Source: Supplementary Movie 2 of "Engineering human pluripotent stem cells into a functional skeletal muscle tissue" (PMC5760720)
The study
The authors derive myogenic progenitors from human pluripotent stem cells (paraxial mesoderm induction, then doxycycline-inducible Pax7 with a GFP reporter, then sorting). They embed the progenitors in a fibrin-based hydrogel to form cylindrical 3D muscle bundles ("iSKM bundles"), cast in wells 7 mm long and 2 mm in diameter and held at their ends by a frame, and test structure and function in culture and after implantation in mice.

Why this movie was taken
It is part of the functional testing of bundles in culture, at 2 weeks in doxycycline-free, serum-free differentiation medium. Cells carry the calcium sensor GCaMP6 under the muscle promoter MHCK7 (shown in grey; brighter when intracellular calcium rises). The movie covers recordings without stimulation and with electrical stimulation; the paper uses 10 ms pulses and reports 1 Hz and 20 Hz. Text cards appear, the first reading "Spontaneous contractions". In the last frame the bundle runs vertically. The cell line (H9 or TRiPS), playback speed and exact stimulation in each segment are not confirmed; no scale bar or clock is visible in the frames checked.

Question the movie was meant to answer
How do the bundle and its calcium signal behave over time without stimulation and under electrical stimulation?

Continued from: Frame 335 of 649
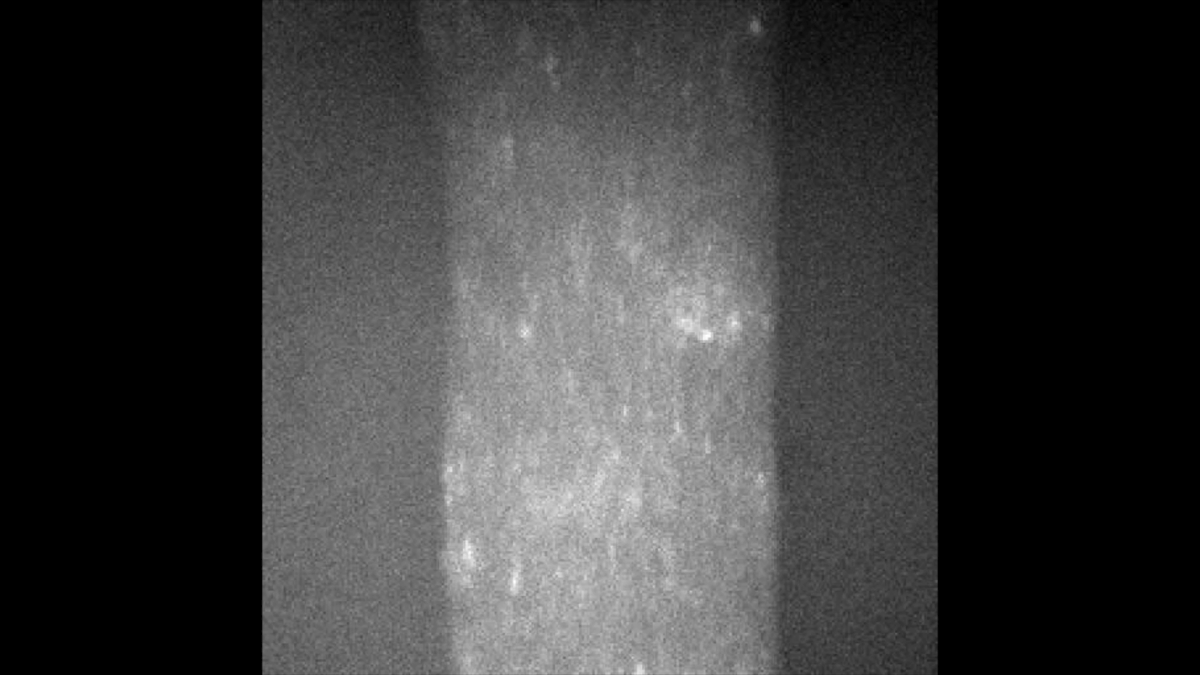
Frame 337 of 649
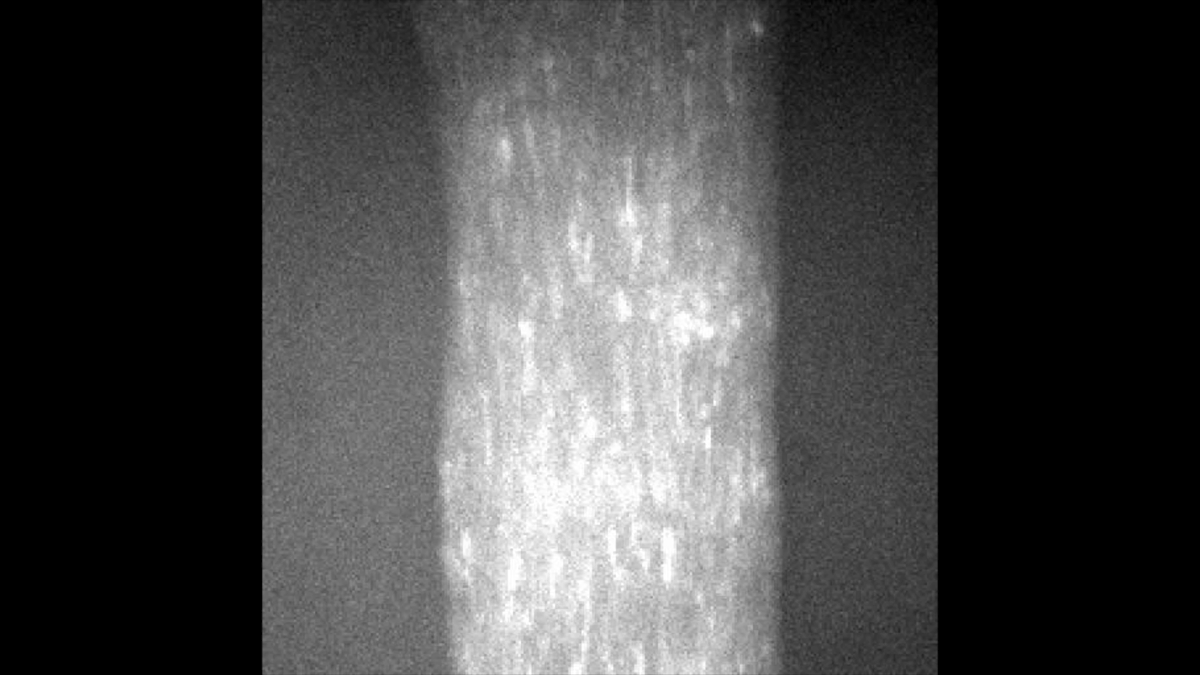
The myotubes fire together again: from near rest, GCaMP6 climbs steeply across the whole visible bundle. This is the second collective transient. It starts after the first had lost about nine tenths of its rise, so the myotubes had re-stored most of their released calcium and were excitable again. The first rise began near frame 300, so the two are about 36 frames apart; a shared pulse is likelier than chance synchrony of spontaneous firing, though no pulse marker confirms it and playback speed is unknown.

Many narrow streaks along the bundle's axis stand out at once, probably single myotubes or parts of them. The mid-to-lower stretch looks brightest, but it is also brighter at rest, and the background beside the bundle fades toward the upper end too. Relative to its own resting level the upper part brightens about as much, so uneven illumination explains the difference better than weaker muscle there. Landmarks in the lower stretch have shifted slightly along the axis, more than those higher up, and the margins bulge a little, suggesting that shortening is beginning as troponin binds the released calcium. Light spreading from bright tissue could exaggerate the bulge.

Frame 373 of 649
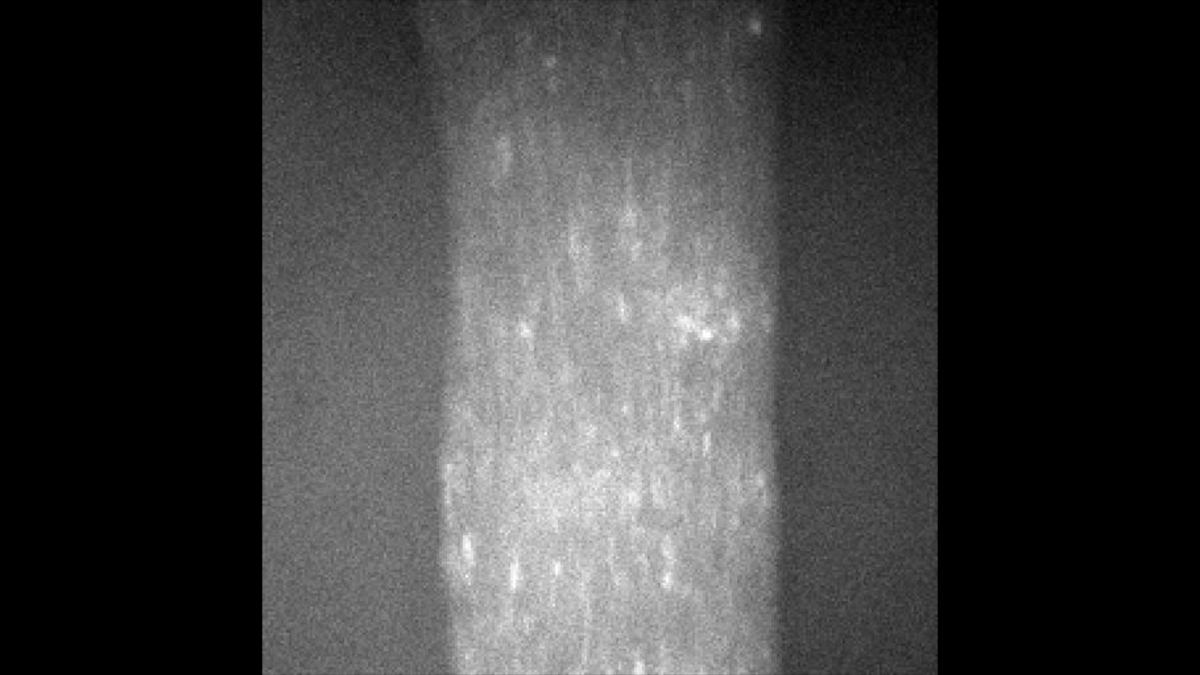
The myotubes complete the second collective calcium transient, relax, and are starting a third. GCaMP6 keeps rising to a peak near frame 341, falls steeply, then fades more slowly, as expected when SERCA re-stores released calcium and the sensor lets go of it late. In the unsaturated upper stretch this peak stands about a quarter higher above the first resting level than the first one did. A little calcium left from the first transient and somewhat fuller release could both contribute.

Shortening follows and outlasts the calcium peak. The tissue is drawn along the bundle's axis, further in the lower stretch than higher up; this graded movement means the tissue itself is being strained, by about 3%. Movement peaks two to four frames after calcium and is half undone only after calcium has fallen by half, probably because cross-bridge detachment and matrix recoil lag behind.

Brightening now returns along the same stretches and many of the same streaks, while landmarks have barely moved, so calcium again leads movement. The three rises are evenly spaced, about 36 frames apart, which strengthens the case for pacing, although playback speed leaves 1 Hz unconfirmed. The cluster near the margin stands out even in the trough, again suggesting a constant signal.

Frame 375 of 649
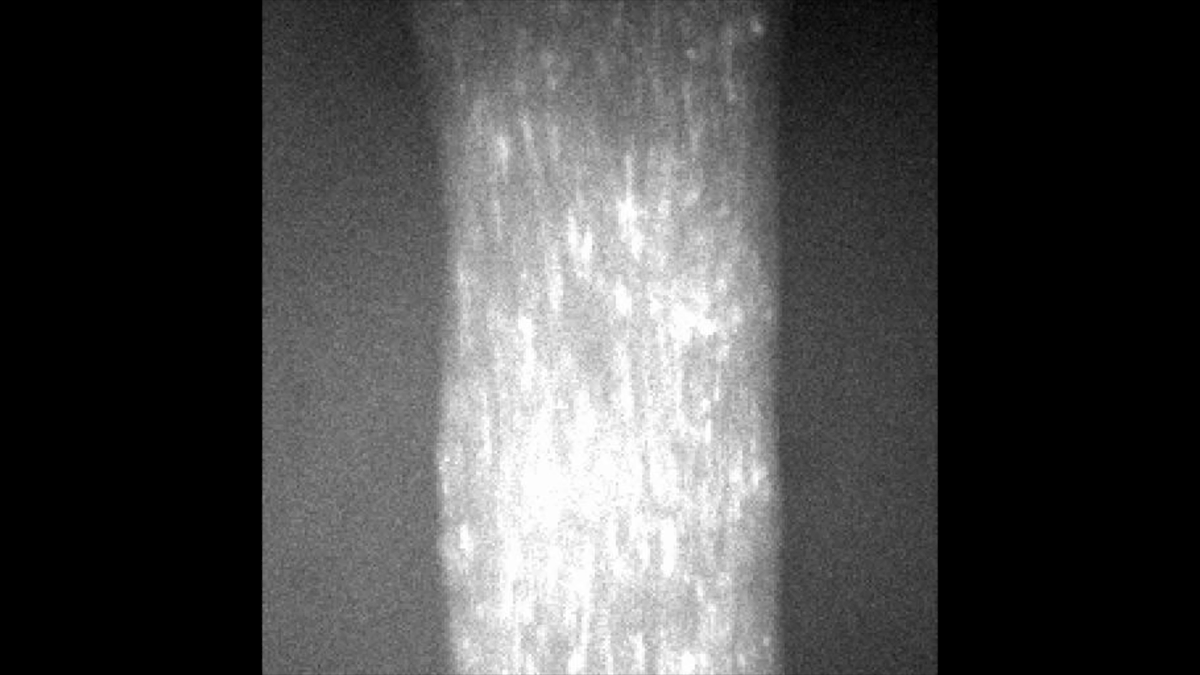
The myotubes carry the third collective transient steeply upward: GCaMP6 was only beginning to brighten two frames ago, and parts of the mid-to-lower stretch now saturate, so the true peak there cannot be read. Near-simultaneous release along the bundle fits one shared trigger better than a wave passed from myotube to myotube. The upper part is dimmer in absolute terms but also lights up in narrow axial streaks and rises by at least as large a fraction of its resting level, so myotubes there are fully excitable.

Shortening has begun. The lower and middle tissue is drawn along the axis toward the upper part, where a landmark near the margin hardly moves. The length between them therefore shrinks by about 2% while one margin bulges slightly, probably as troponin-bound calcium lets cross-bridges pull.

The cluster near the margin looks brighter and broader now because light from surrounding responsive myotubes has risen around it. Before saturation intervenes, its own excess over that surround stays nearly the same as at rest. It is therefore more likely strongly expressing, autofluorescent or chronically calcium-loaded material lying among active myotubes than a strongly responding group.

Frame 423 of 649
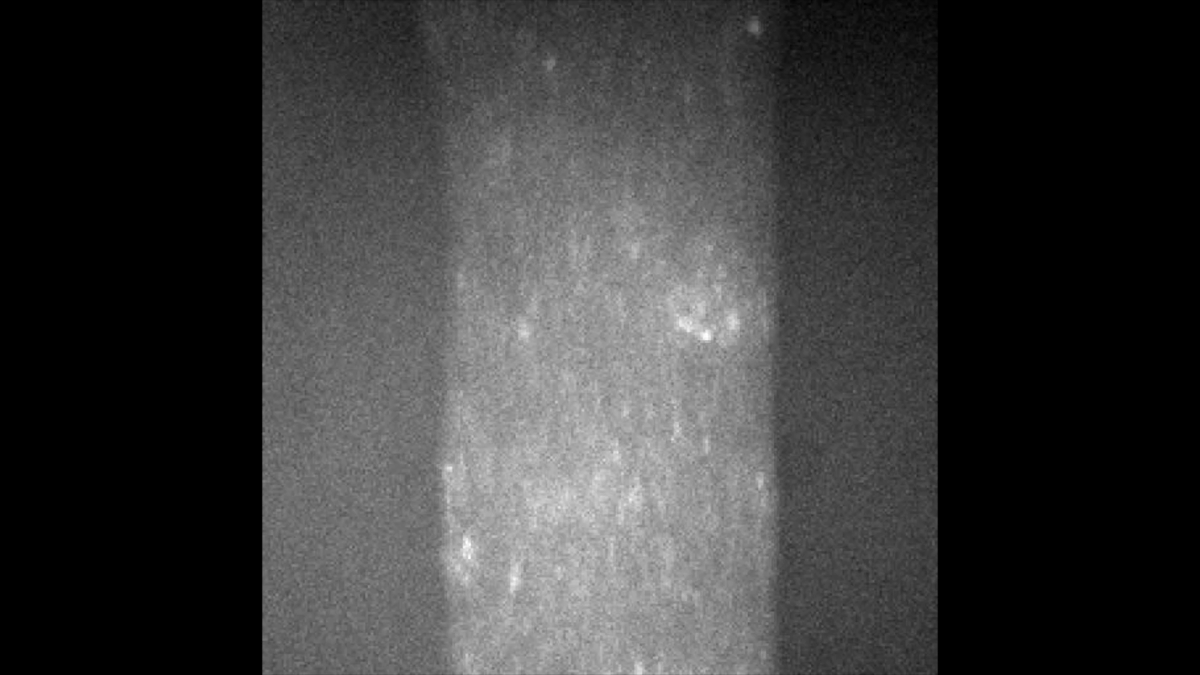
The myotubes complete the third collective transient, relax, and then stay quiet. GCaMP6 peaks near frame 377, slightly higher than before, loses half of its rise in about ten frames and fades more slowly to near rest. The tissue is still being drawn along the axis just after the calcium peak, reaches its furthest position a few frames later, and then returns more slowly than the signal falls. The lower stretch again moves further than the middle. Force therefore lags calcium, with cross-bridge detachment and recoil finishing relaxation as SERCA re-stores calcium. Lower landmarks stop slightly short of where they began before the first transient, probably slow creep of the matrix.

The expected fourth transient does not appear: 50 frames have passed since the third rise began, against 36 between earlier ones. The absence is bundle-wide, so a pause or end of pulses, or an edit in the clip, seems likelier than many myotubes failing independently. Three evenly spaced responses and then none fit a short run of three pulses. No obvious scattered firing fills the gap, suggesting little spontaneous activity here, although brief flashes could be missed. The cluster near the margin keeps its persistent signal.

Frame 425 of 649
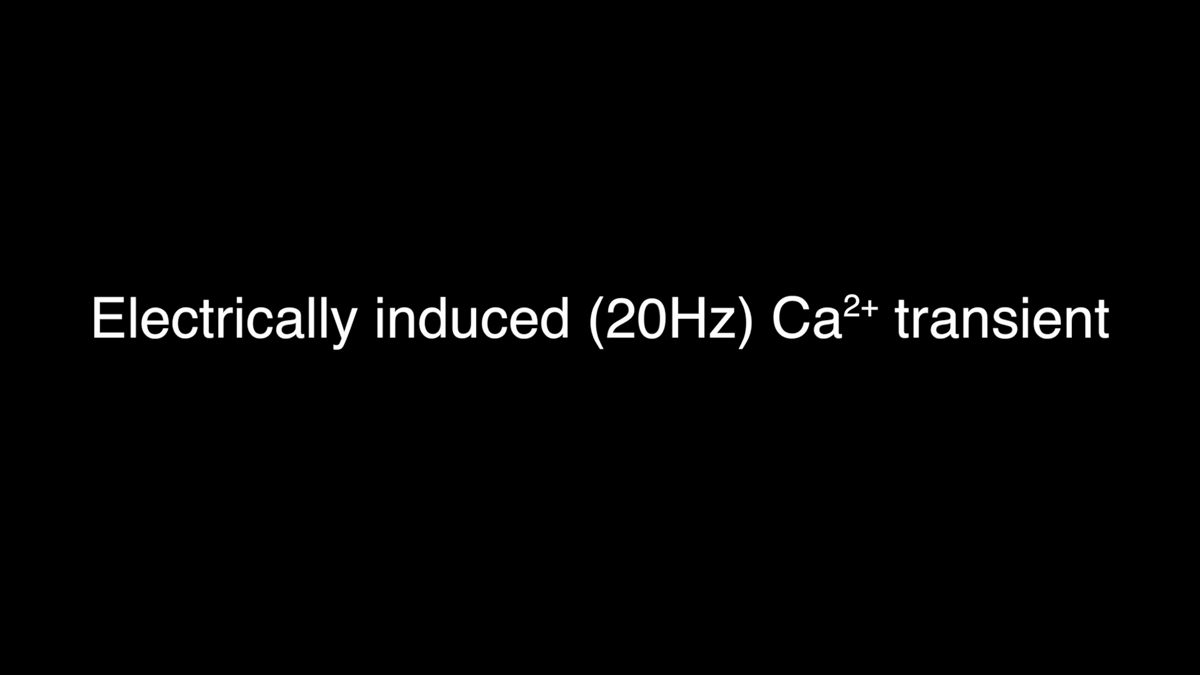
The 1 Hz recording ends with the myotubes near rest after three collective transients, each followed by calcium re-uptake and mechanical recovery. Because the clip closes during that quiet spell, the missing fourth transient fits pulses having stopped, or an edit, better than failing excitability, though neither is confirmed. The new card announces a 20 Hz calcium transient; no tissue is visible yet.

Pulses would now arrive every 50 ms. If the earlier 36-frame spacing was one second, that is about two frames, far shorter than the decay seen at 1 Hz. SERCA should therefore not clear calcium between pulses, so release should sum into one sustained rise, with cross-bridges held in a fused, tetanus-like contraction. The card's singular "transient" hints at this. A smooth GCaMP6 plateau alone would not prove fusion, since the sensor is slow and the display already saturated. Larger, sustained shortening would be stronger evidence; a sagging signal could mean failing excitation or store depletion.

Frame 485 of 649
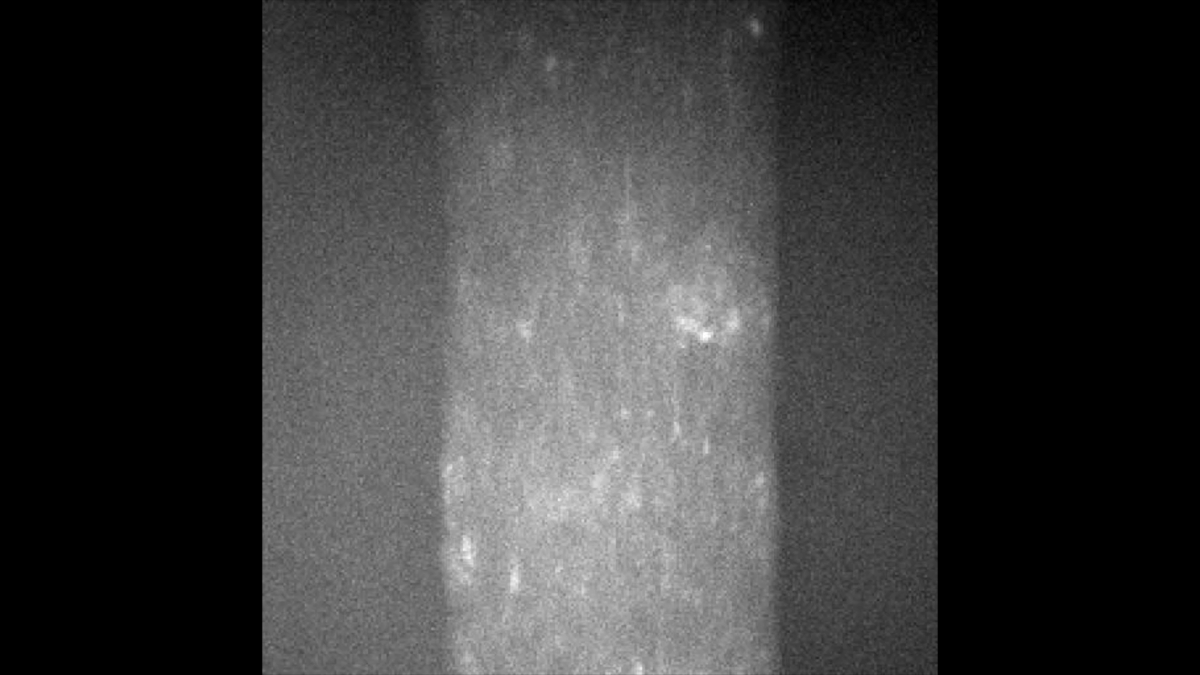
The myotubes are at rest, and the 20 Hz train has not yet taken hold. GCaMP6 is dim and diffuse across the bundle, and nothing is saturated as it was near the 1 Hz peaks. If pulses were already arriving every 50 ms and the myotubes were following them, the whole tissue should be bright.

This is the same bundle as in the 1 Hz recording: the same cluster and streaks lie in the same places. Its signal also matches the level at which that recording closed, a few percent of a transient above the first resting level, and its lower landmarks are still slightly displaced in the same way. The two recordings may therefore follow closely, although the gap is not stated. If so, SERCA has returned nearly all the calcium released by the earlier pulses, leaving plenty to release and room on the sensor to report it.

The cluster near one margin stands out again, consistent with its persistent signal. Short axial streaks near the opposite margin are also bright, and could be strongly expressing myotubes or ones with raised calcium. The nearly parallel margins give a relaxed reference for judging any sustained shortening.

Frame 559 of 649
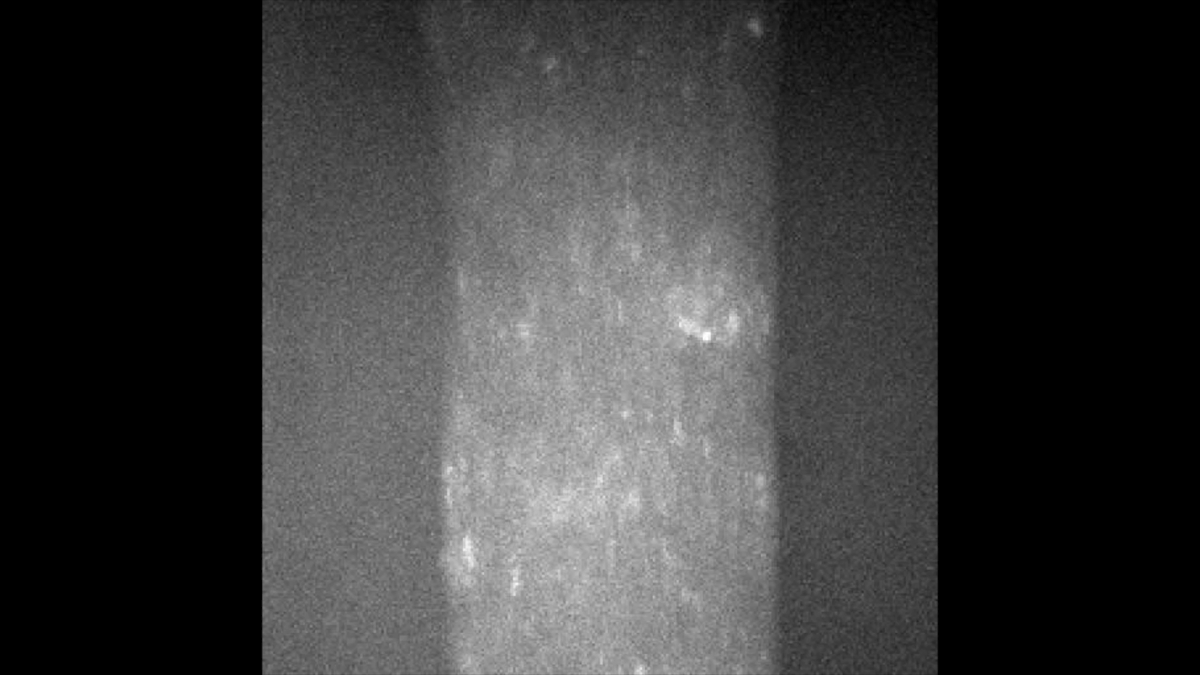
The myotubes stay at rest throughout this interval, so the 20 Hz train has not visibly begun. GCaMP6 drifts down by only a few percent of a transient's height and levels off close to the first resting level. This looks like the last tail of the earlier activity being cleared, as SERCA uptake settles against the slow leak from the stores. Landmarks keep their places, apart from slight further lengthening in the lower stretch, and the margins do not bulge, so neither calcium release nor shortening is evident.

If 36 frames is one second, the quiet lasts about two seconds, with no collective spontaneous firing and no bright local flash standing out. That differs from the movement in the first recording. That transmitted-light clip could be of another bundle, or spontaneous activity may come in bouts too widely spaced for this window. Weak single-myotube flashes could still be missed.

The cluster and the short axial streaks near the opposite margin also hold steady, favouring strong sensor expression, autofluorescence or chronically raised calcium over individual firing. A later bundle-wide rise would therefore be easier to attribute to the pulses.

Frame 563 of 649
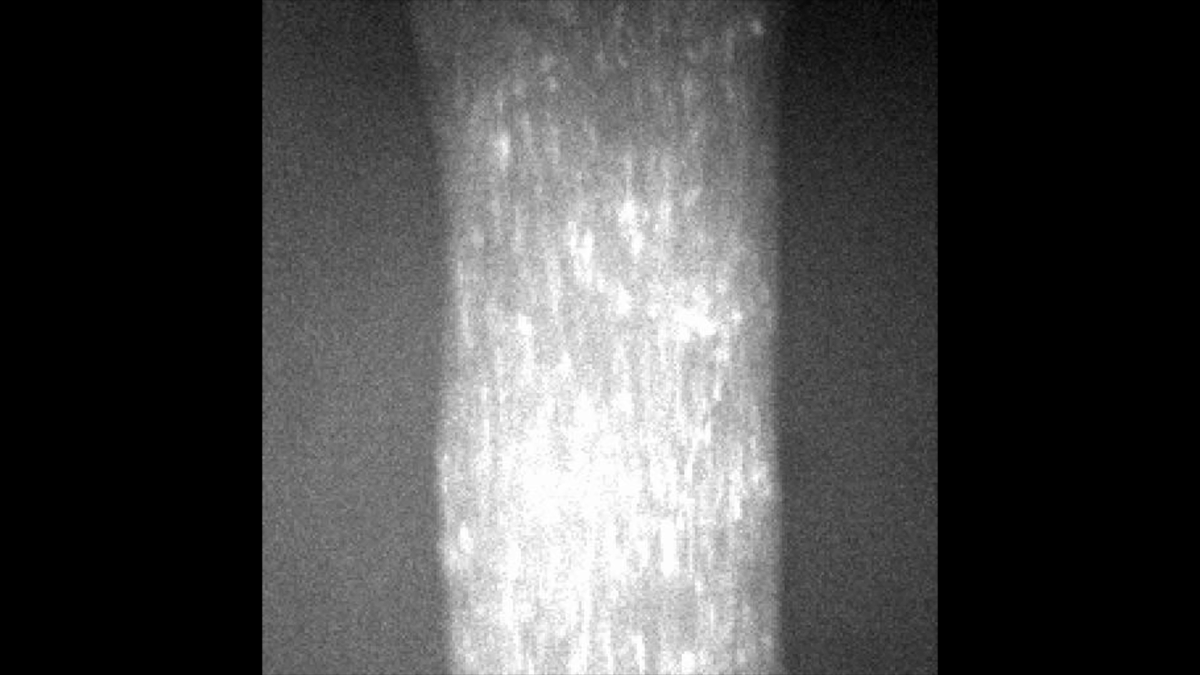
The 20 Hz train has probably begun: the myotubes leave rest together, and calcium floods the whole visible bundle. GCaMP6 jumps within one frame of the quiet baseline and keeps climbing until the mid-to-lower stretch saturates, while narrow axial streaks also brighten in the dimmer upper part. After so long without collective firing, a shared field trigger, driving Cav1.1-gated ryanodine receptor release, is far likelier than chance synchrony.

Shortening follows quickly. Landmarks shift only slightly in the first bright frame, then further along the axis toward the upper part, where one near the margin stays put. The length between shrinks by roughly two percent and both margins bulge, though glare may exaggerate this.

If 36 frames is one second, only two or three pulses have arrived. So far this resembles the start of a 1 Hz twitch; summation will show only if calcium and shortening persist where a single twitch would already be relaxing.

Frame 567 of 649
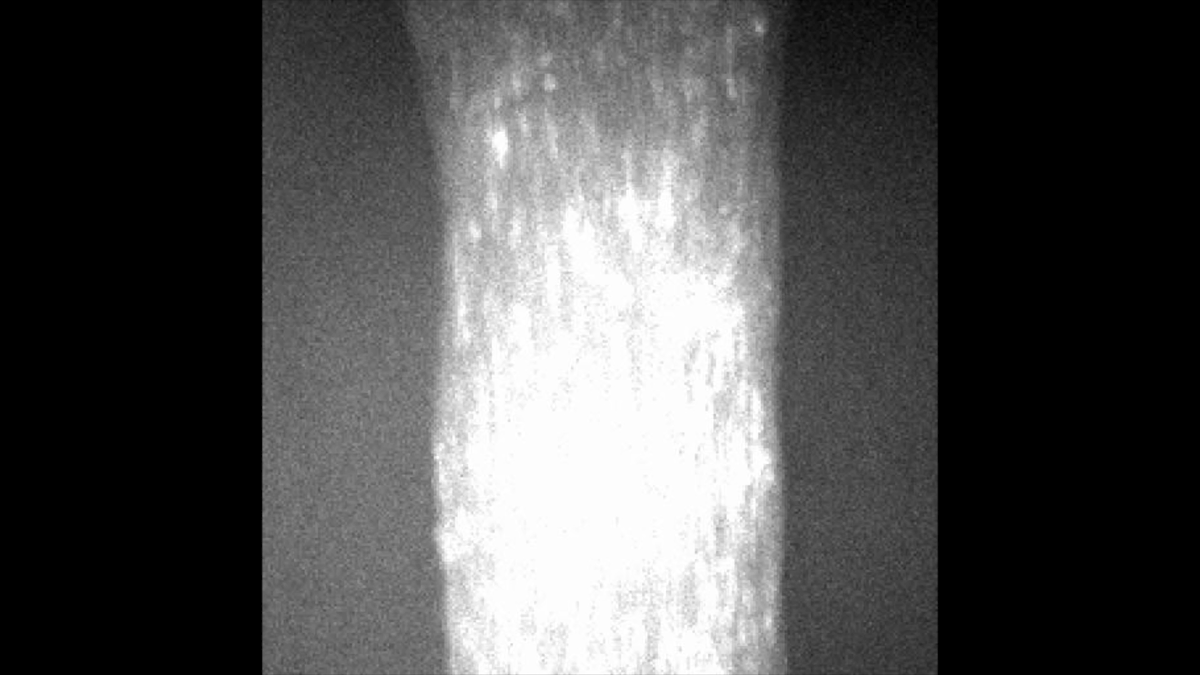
The myotubes release still more calcium and shorten further, as expected if successive pulses are summing. GCaMP6 keeps climbing, with no dip in the sampled frames, until saturation spreads from the mid-to-lower stretch well up the bundle and swallows many separate streaks. The true calcium level there, and any pulse-by-pulse ripple, is now hidden. The upper stretch remains readable, and its rise already exceeds the tallest 1 Hz transient by about a third.

Cross-bridges are clearly pulling. Tissue in the lower-middle bundle is drawn further along the axis, tissue higher up moves less, and landmarks near the upper end barely move. The length between shrinks by another three to four percent, to about five to seven percent in all, while both margins bulge. This graded movement means the muscle is shortening, not just being carried.

The response is about seven frames old, beyond the point where each 1 Hz transient had peaked, and it is still growing in both calcium and shortening. That points to summation rather than one large twitch: renewed release before SERCA can clear calcium is the likely cause. Whether the muscle can hold this state is not yet shown.

